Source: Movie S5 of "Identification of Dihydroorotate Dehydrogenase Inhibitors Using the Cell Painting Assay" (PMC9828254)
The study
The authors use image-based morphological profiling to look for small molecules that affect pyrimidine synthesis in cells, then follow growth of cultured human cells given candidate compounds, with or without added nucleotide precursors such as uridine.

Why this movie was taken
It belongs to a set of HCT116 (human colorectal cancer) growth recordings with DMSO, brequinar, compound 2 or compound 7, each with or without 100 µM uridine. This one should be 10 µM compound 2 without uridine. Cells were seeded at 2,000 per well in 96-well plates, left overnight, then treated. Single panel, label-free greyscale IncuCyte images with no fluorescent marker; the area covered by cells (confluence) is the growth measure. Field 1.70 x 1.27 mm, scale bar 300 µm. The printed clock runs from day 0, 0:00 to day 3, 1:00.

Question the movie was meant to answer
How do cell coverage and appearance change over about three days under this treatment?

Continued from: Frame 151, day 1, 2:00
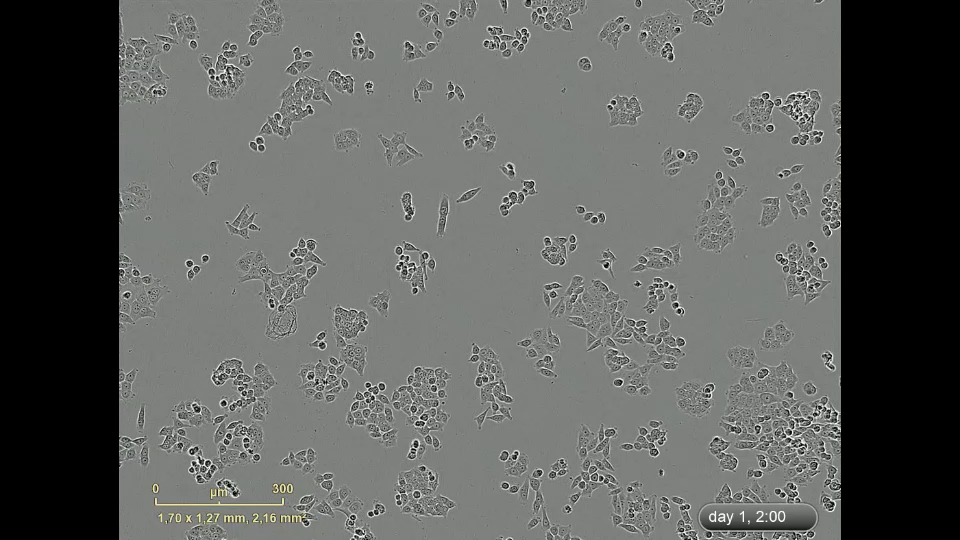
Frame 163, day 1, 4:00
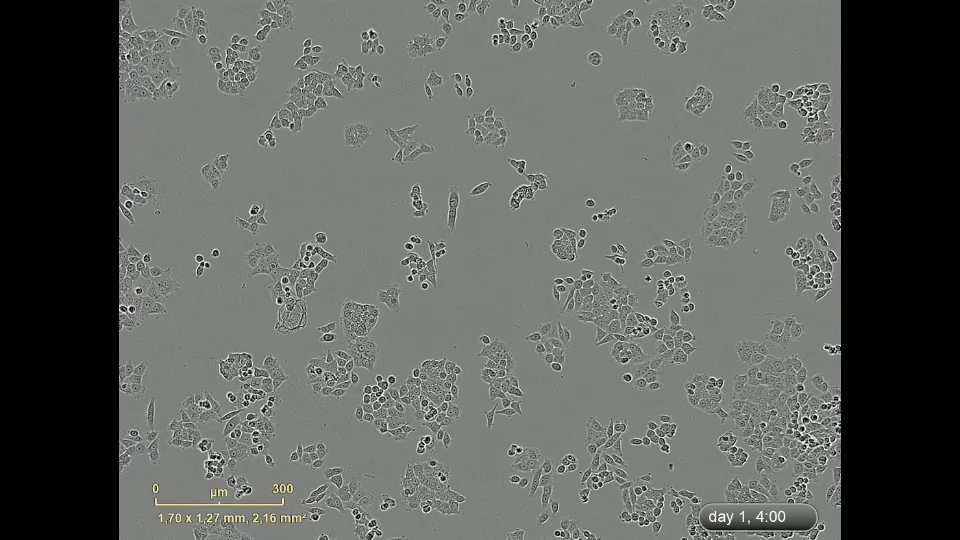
The largest colony is turning more of its crowded cells into flat epithelium. In the lower-right mass, polygonal cells with visible nuclei spread down the inner flank, where elongated and packed cells stood before, and the refractile crowd is pushed back toward the right edge. The small flat island above comes to lie against the sheet. Actin-driven spreading and new cell-cell junctions probably drive this, adding area without necessarily adding cells.

The two-lobed cell at the edge of the upper group has gone by 3:00, leaving flat cells, as expected if its daughters respread quickly, though they cannot be traced. At 3:00 another bright round cell stands farther inside the group with a dark bar across it, resembling a metaphase plate, and by 4:00 it too has given way to flat cells. The two sequences together strengthen the case for normal, rapid mitosis here.

The neighbouring island goes the other way, with round cells appearing inside its formerly flat surface, while one pointed cell reaches toward the mass. The crenated body persists without widespread death. Growth is therefore not arrested yet, although these shape changes cannot give its rate.

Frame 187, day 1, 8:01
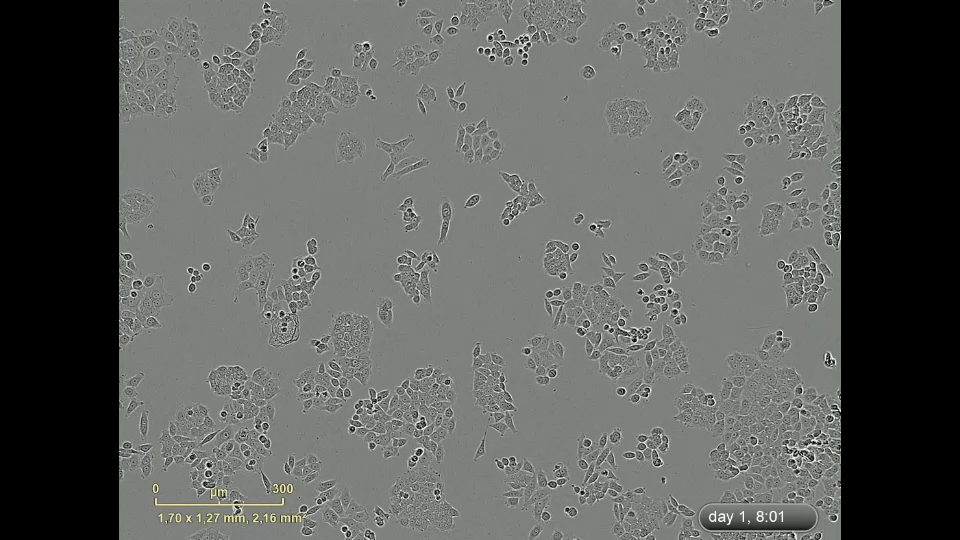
The colonies now shift more clearly toward joined epithelium, and the lower-right mass grows by merger. The rosette beside it first flattens while keeping a few round cells, then meets the sheet at their shared border. The two compact balls on the lower-left flank also spread and join, so that contraction was reversible. Inside the mass, flat polygonal cells replace much of the refractile crowd, leaving a smaller bright band near the right edge. Protrusion and new cell-cell junctions probably drive this. Piled cells in the lower-left colonies flatten too, making spreading a field-wide trend: coverage goes from about 34 to 38% in four hours while bright-rimmed round cells become scarcer.

In the two isolated islands above the centre, the roughly eight cells the looser one held at 0, 18:00 have become about sixteen, and rounding has died away. One round of division has therefore been completed there and the cells are now spreading.

Rounding persists locally: a row of beads is held between two flat groups left of the mass, and round cells appear atop the small island above it, possibly entering mitosis. The large round body near the top is a tight pair of cells that has stayed poorly spread since yesterday, so its persistence says nothing about mitotic delay.

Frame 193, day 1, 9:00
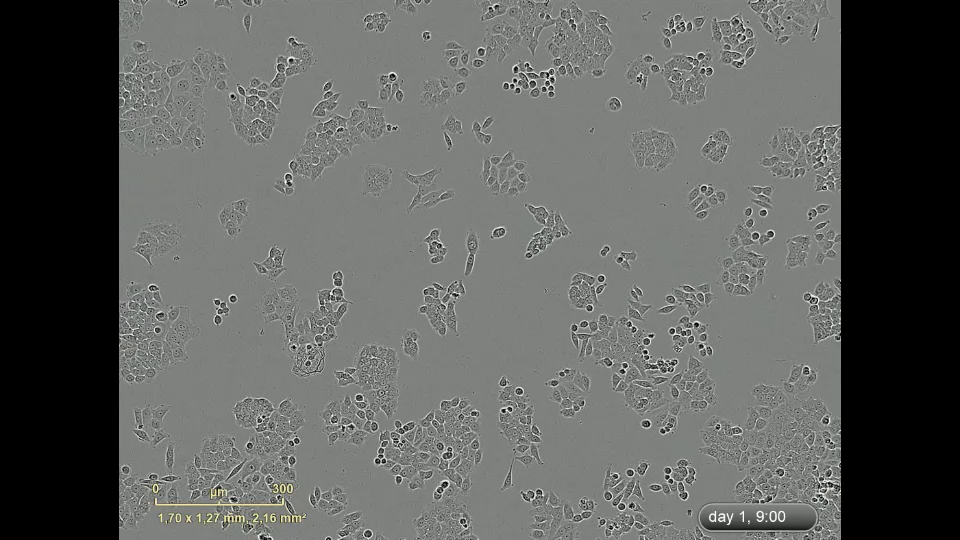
The colonies change little in area over this hour, but their cells keep exchanging rounded and spread states. In the group above the bead row, stacked round cells flatten into a broad triangular one, and the ball cluster left of the large mass opens around a spread centre. On the rosette that joined the mass, a round pair becomes one elongated cell beside a separate dark round one. Adhesion and protrusion probably drive this.

The rounding I flagged as possible mitosis on the island above gives no clear daughters: its flat part now holds overlapping darker cells, while rounded cells stand at its upper flank. The tight pair near the top stays compact, with a clear boundary between its two cells, and a thin skirt of cytoplasm begins to show at one side, so weak attachment rather than mitosis explains its shape.

In the loose ring of round cells, one already irregular cell now looks granular and blebbed, possibly apoptosis, but its neighbours look intact. The field has shifted, pushing the mass's refractile band partly out of view, so its fate cannot be followed; the part of the field that stays in view holds at about 38% coverage.

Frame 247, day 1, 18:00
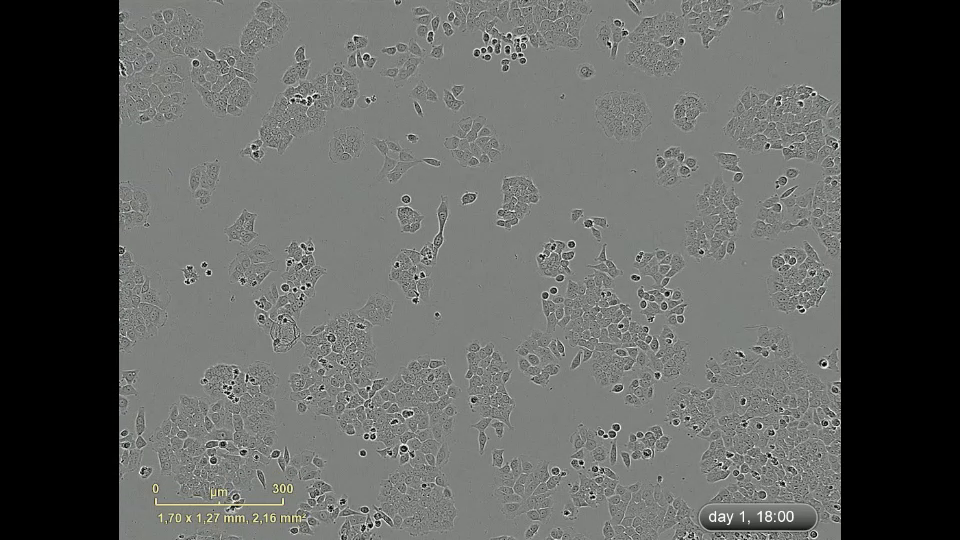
The cells are now growing larger rather than more numerous, at least where they can be counted. The looser of the two isolated islands above the centre widens by about a third while keeping roughly sixteen or seventeen cells, and the compact one does much the same with about two dozen. No cell rounds up in either island in any hourly frame, although both were full of round cells a day in. A halt before mitosis with continued growth and flattening would produce this, as expected if pyrimidine supply limits S phase, but the cell-cycle stage is not shown.

Colonies also keep merging. The bead row between the two flat groups left of the lower-right mass gives way by 15:00 to polygonal cells, and the groups form one sheet that holds to 18:00, probably through spreading and new junctions. Across the mass, scattered refractile cells become more common after 12:00. Some have smooth rims, fitting mitotic rounding, so the halt is not universal; others are small, dark and irregular, fitting dying cells being pushed out of the sheet.

The tight pair near the top flattens from about 12:00, revealing two separate nuclei. The loose round cluster at the top does not spread, probably reflecting poor adhesion. Coverage climbs from about 38 to 46%, a slower relative rise than on the first day.

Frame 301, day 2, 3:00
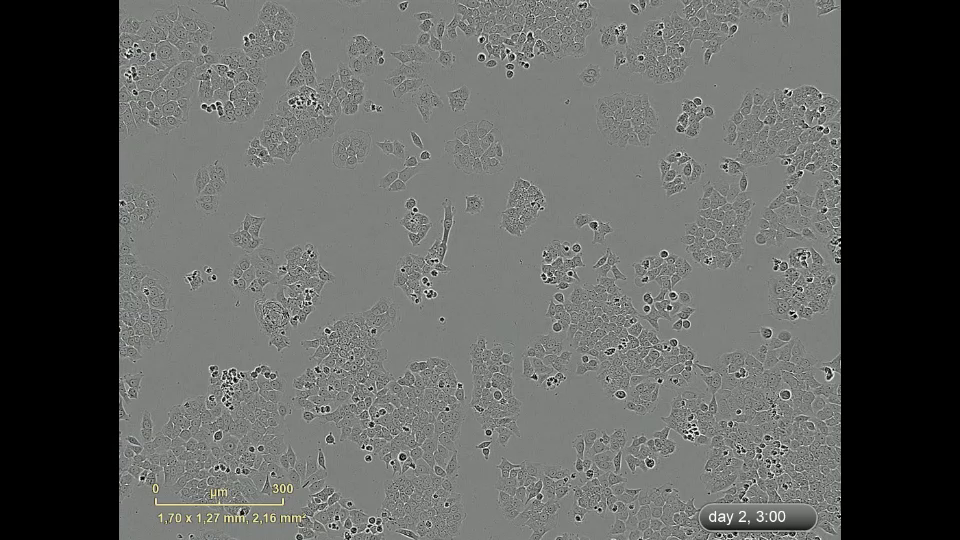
Expansion is slowing, while more cells appear to die inside the colonies. On the left flank of the lower-right mass, a few refractile bodies at 21:00 build steadily into a dense cluster of small, bright and dark beads by 3:00; similar clusters grow in the middle of the mass and emerge in the neighbouring sheet. Their persistence and fragmented look fit apoptotic cells extruded from the epithelium better than mitotic rounding. Pyrimidine shortage and replication stress could drive this, but crowding could contribute.

The two isolated islands above the centre still show no rounding and no clear change in cell number, yet the compact one widens by about a sixth and its nuclei stand farther apart. Some upper-left cells likewise look broad with large nuclei. Growth without division is the simplest reading, and in melanoma cells blocking DHODH does arrest cells in S phase (PMC5762515). Coverage rises only from about 46 to 52% in nine hours. Companion recordings from the same series that go on to fill the field more than double their coverage per day at this stage, so this slowing is not a lack of space.

Pointed cells begin bridging the neighbouring sheet to the mass, so fusion continues. The pair near the top is now flat with its two nuclei side by side, and part of the loose round cluster there gives way to spread cells, so their poor adhesion was not permanent.

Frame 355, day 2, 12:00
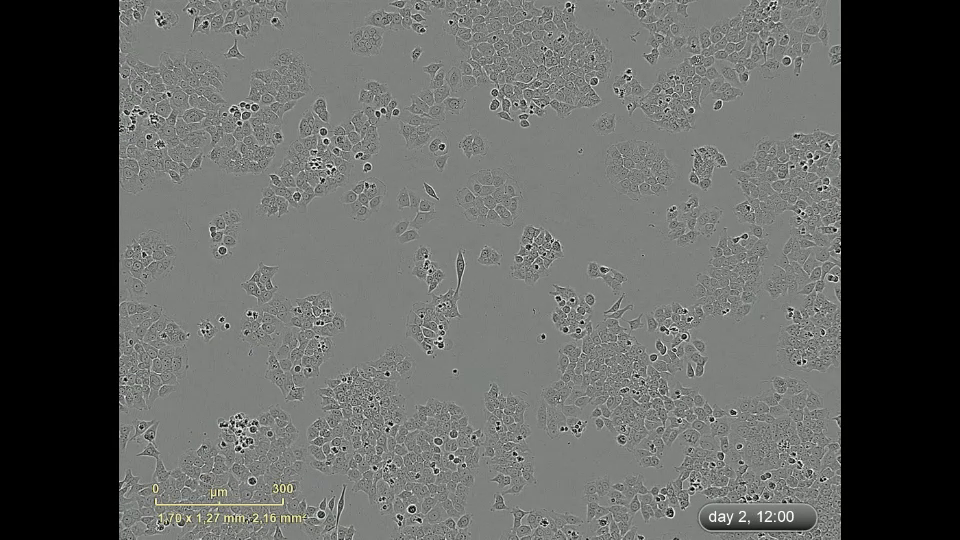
Most countable cells remain undivided, while individual mitoses here run at very different speeds. In the two isolated islands above the centre, the outlines widen by roughly a sixth but cell number hardly changes; one cell in the compact island rounds at 8:00 and is flat again by 9:00, the only rounding seen there in about a day. At the mass's upper border two cells contrast. One rounds at 3:00, is dumbbell-shaped at 4:00 and has flattened by 5:00, a normal division. Its neighbour has been round since 1:00, looks lobed at 4:00, returns to a single rounded body and flattens only around 12:00. About ten hours is far too long for ordinary mitosis; delayed mitosis or failed cytokinesis could explain it, possibly after incomplete replication.

The bead cluster on the lower-left colony persists throughout, as expected for dead cells stuck to the sheet. Fragmented bodies also build up from about 7:00 in the small group above the sheet left of the lower-right mass. Apoptosis after replication stress is plausible, but the images cannot show whether pyrimidine depletion caused it.

Living cells still adhere and join: the bridge from that sheet to the mass broadens. Coverage gains only about four points in nine hours. Field drift hides much of the mass, so its bead clusters cannot be followed.

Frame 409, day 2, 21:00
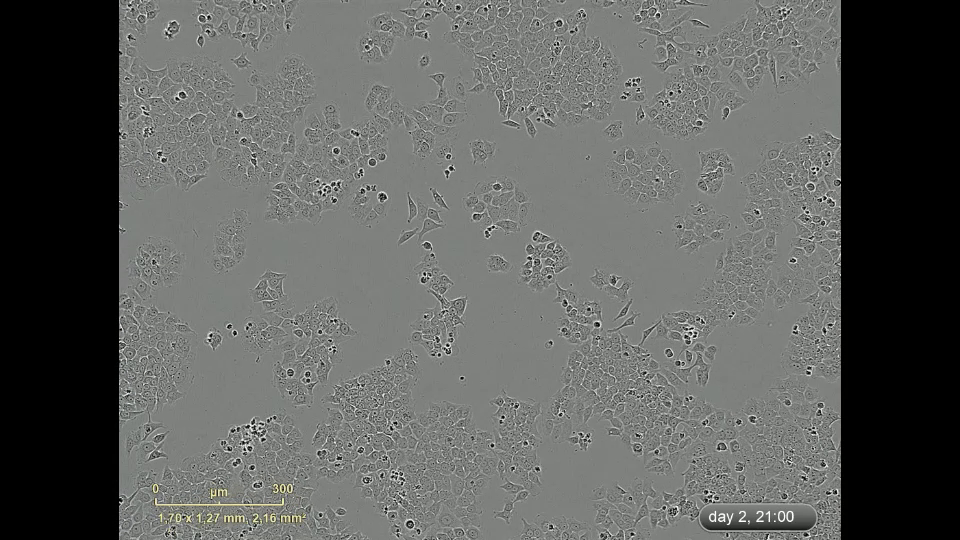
Division restarts in places after a long pause, beside continuing cell loss. In the looser isolated island above the centre, where no cell had rounded for more than a day, bright round cells appear from 16:00 and keep appearing to 21:00, each gone or replaced by smaller neighbours within an hour or two. The compact island follows with round cells at 17:00 and 18:00 and widens further. Cells that had halted thus seem to have finished enough replication to enter mitosis. Fragments also collect at the looser island's rim and a dark body persists in the compact one, so some of these late attempts may end in death.

Colony fusion still adds some coverage. The bottom-centre sheet closes the gap to the narrow colony on its right, and upper-left colonies fuse more fully as the row of refractile cells between them largely gives way to flat epithelium. The small island left of centre holds several round and dark bodies until 15:00, yet is a nearly uniform flat patch from 18:00; respreading, division or detachment of dead cells could each explain this.

The lower-left bead cluster remains, and a swollen, granular round cell stands with smaller fragments on a small upper-left island from 18:00. Meanwhile the long central spindle retracts into its neighbouring cluster by 18:00, so surviving cells remain motile and adhesive. Coverage reaches only about 59%.

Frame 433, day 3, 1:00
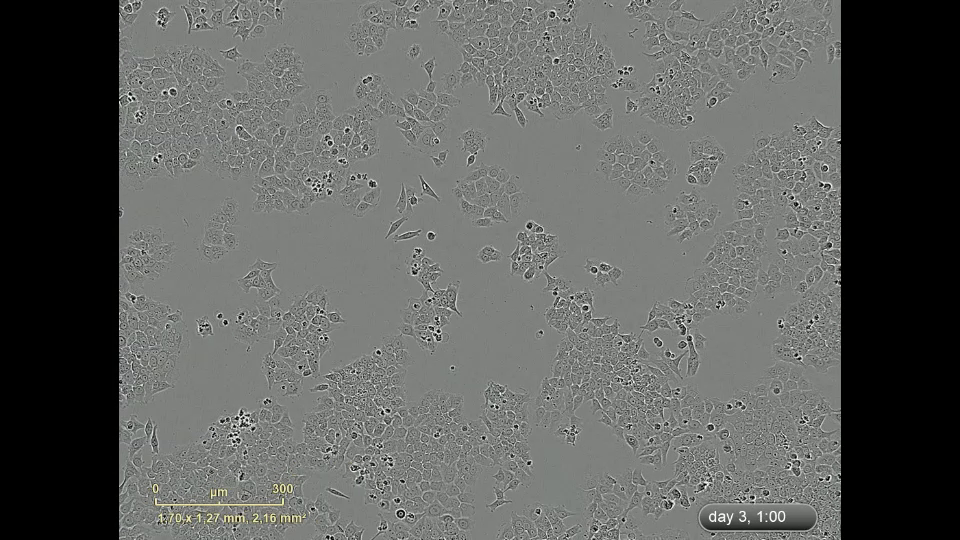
Some cells clearly still reach mitosis, even as dead cells remain on the colonies. In the small colony left of the bottom-centre sheet, one round cell at 21:00 carries a dark central bar resembling a metaphase plate; its site is flat an hour before and an hour after, so it rounds and respreads at a normal mitotic pace. A second round cell beside it had already been rounded for about three hours before it flattened, a slower passage, and the small dark body under it persists and is probably dead. In the looser isolated island above the centre, the burst of rounding leaves about twenty-two cells where there had been about seventeen since day 1, and the compact island rounds further cells as well. The arrest was therefore partial or temporary: a pause of more than a day, then slow renewed division.

The lower-left bead cluster persists, as does the lone granular, blebbed body near the left edge, fitting dead cells held on the epithelium. The looser island sheds the beads at its lower rim without disrupting its flat cells. Elsewhere, a pointed group right of centre contracts into round cells.

After three days the cells cover about 60% of the field and have gained little on the last day. Three companion recordings from the series are by now about 95% covered, so growth here is held back, although no frame says by which compound.

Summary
HCT116 cells are adherent epithelial cells that need pyrimidines to divide, made through DHODH or salvaged from uridine. At 0:00 they were sparse singles, pairs and small clusters covering about 13% of the field. Through about 0, 16:00 they cycled between rounded and spread shapes, while apparent cell number probably rose faster than area (0, 11:00). Between about 0, 18:00 and 1, 4:00 the cells of small isolated islands roughly doubled, with rounding, daughter-like pairs and one probable metaphase cell. Colonies then flattened and merged, and growth changed character: from about 1, 9:00 those islands kept widening at almost constant cell number, with no rounding in hourly frames for a day or more. From about 1, 12:00 small dark and refractile bodies accumulated in some colonies, fitting apoptotic cells retained on the epithelium. Mitoses returned in the islands from about 2, 16:00.

By 3, 1:00 large, flat sheets covering about 60% of the field were separated by open plastic.

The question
The movie answers it largely. Coverage rises from about 13% to 29% at 1, 0:00 and 50% at 2, 0:00, then only to about 60%. Compact, refractile cells give way to broad, flat epithelium with patches of probable dead cells. Growth is slower than it can be: of five companion recordings examined, three climb to about 95% and two stall at about 45 to 50%, from similar starting densities. The split becomes plain after about 1, 12:00, which fits a supply that lasts for roughly one division. Open plastic remains, so space is not the limit. The treatment stays uncertain: this recording behaves like an inhibitor well without uridine, but the first file in the series stalls although Movie S1 should be DMSO, so file order does not identify the compound. DHODH activity, pyrimidine pools and the cause of death are not reported by these images.

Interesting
1. Flattening goes with growth arrest. The bright-rimmed, rounded share of the cell area falls by about two thirds by 1, 12:00 here and in the two other stalled recordings, but by only about a third to two fifths in the three growing ones. Focus alone is therefore an unlikely cause. Fewer mitoses and continued growth of stalled, well-attached cells could explain it. The pattern is clear, the cause a guess. Test it with phospho-histone H3 and cell volume, with and without uridine.

2. Cells enlarged without dividing for a day or more, then some divided. One island held about 17 cells from day 1 to late on day 2 and about 22 at the end. Slow S phase that is eventually completed would do this; in melanoma cells DHODH loss arrests S phase and uridine relieves it (PMC5762515). A cell that stayed round for about ten hours on day 2 suggests that some late mitoses are faulty. Confidence is good for the pause, low for its stage. Test it with EdU, DNA content and a FUCCI reporter.

3. Dead-looking bodies collected in patches, notably on the lower-left colony, while nearby areas stayed clean. This could reflect inherited stress in a clone, local crowding, or poor clearance of corpses. I am moderately sure of death and unsure of its cause. Test it with a caspase-3/7 reporter and lineage tracking, with and without uridine.

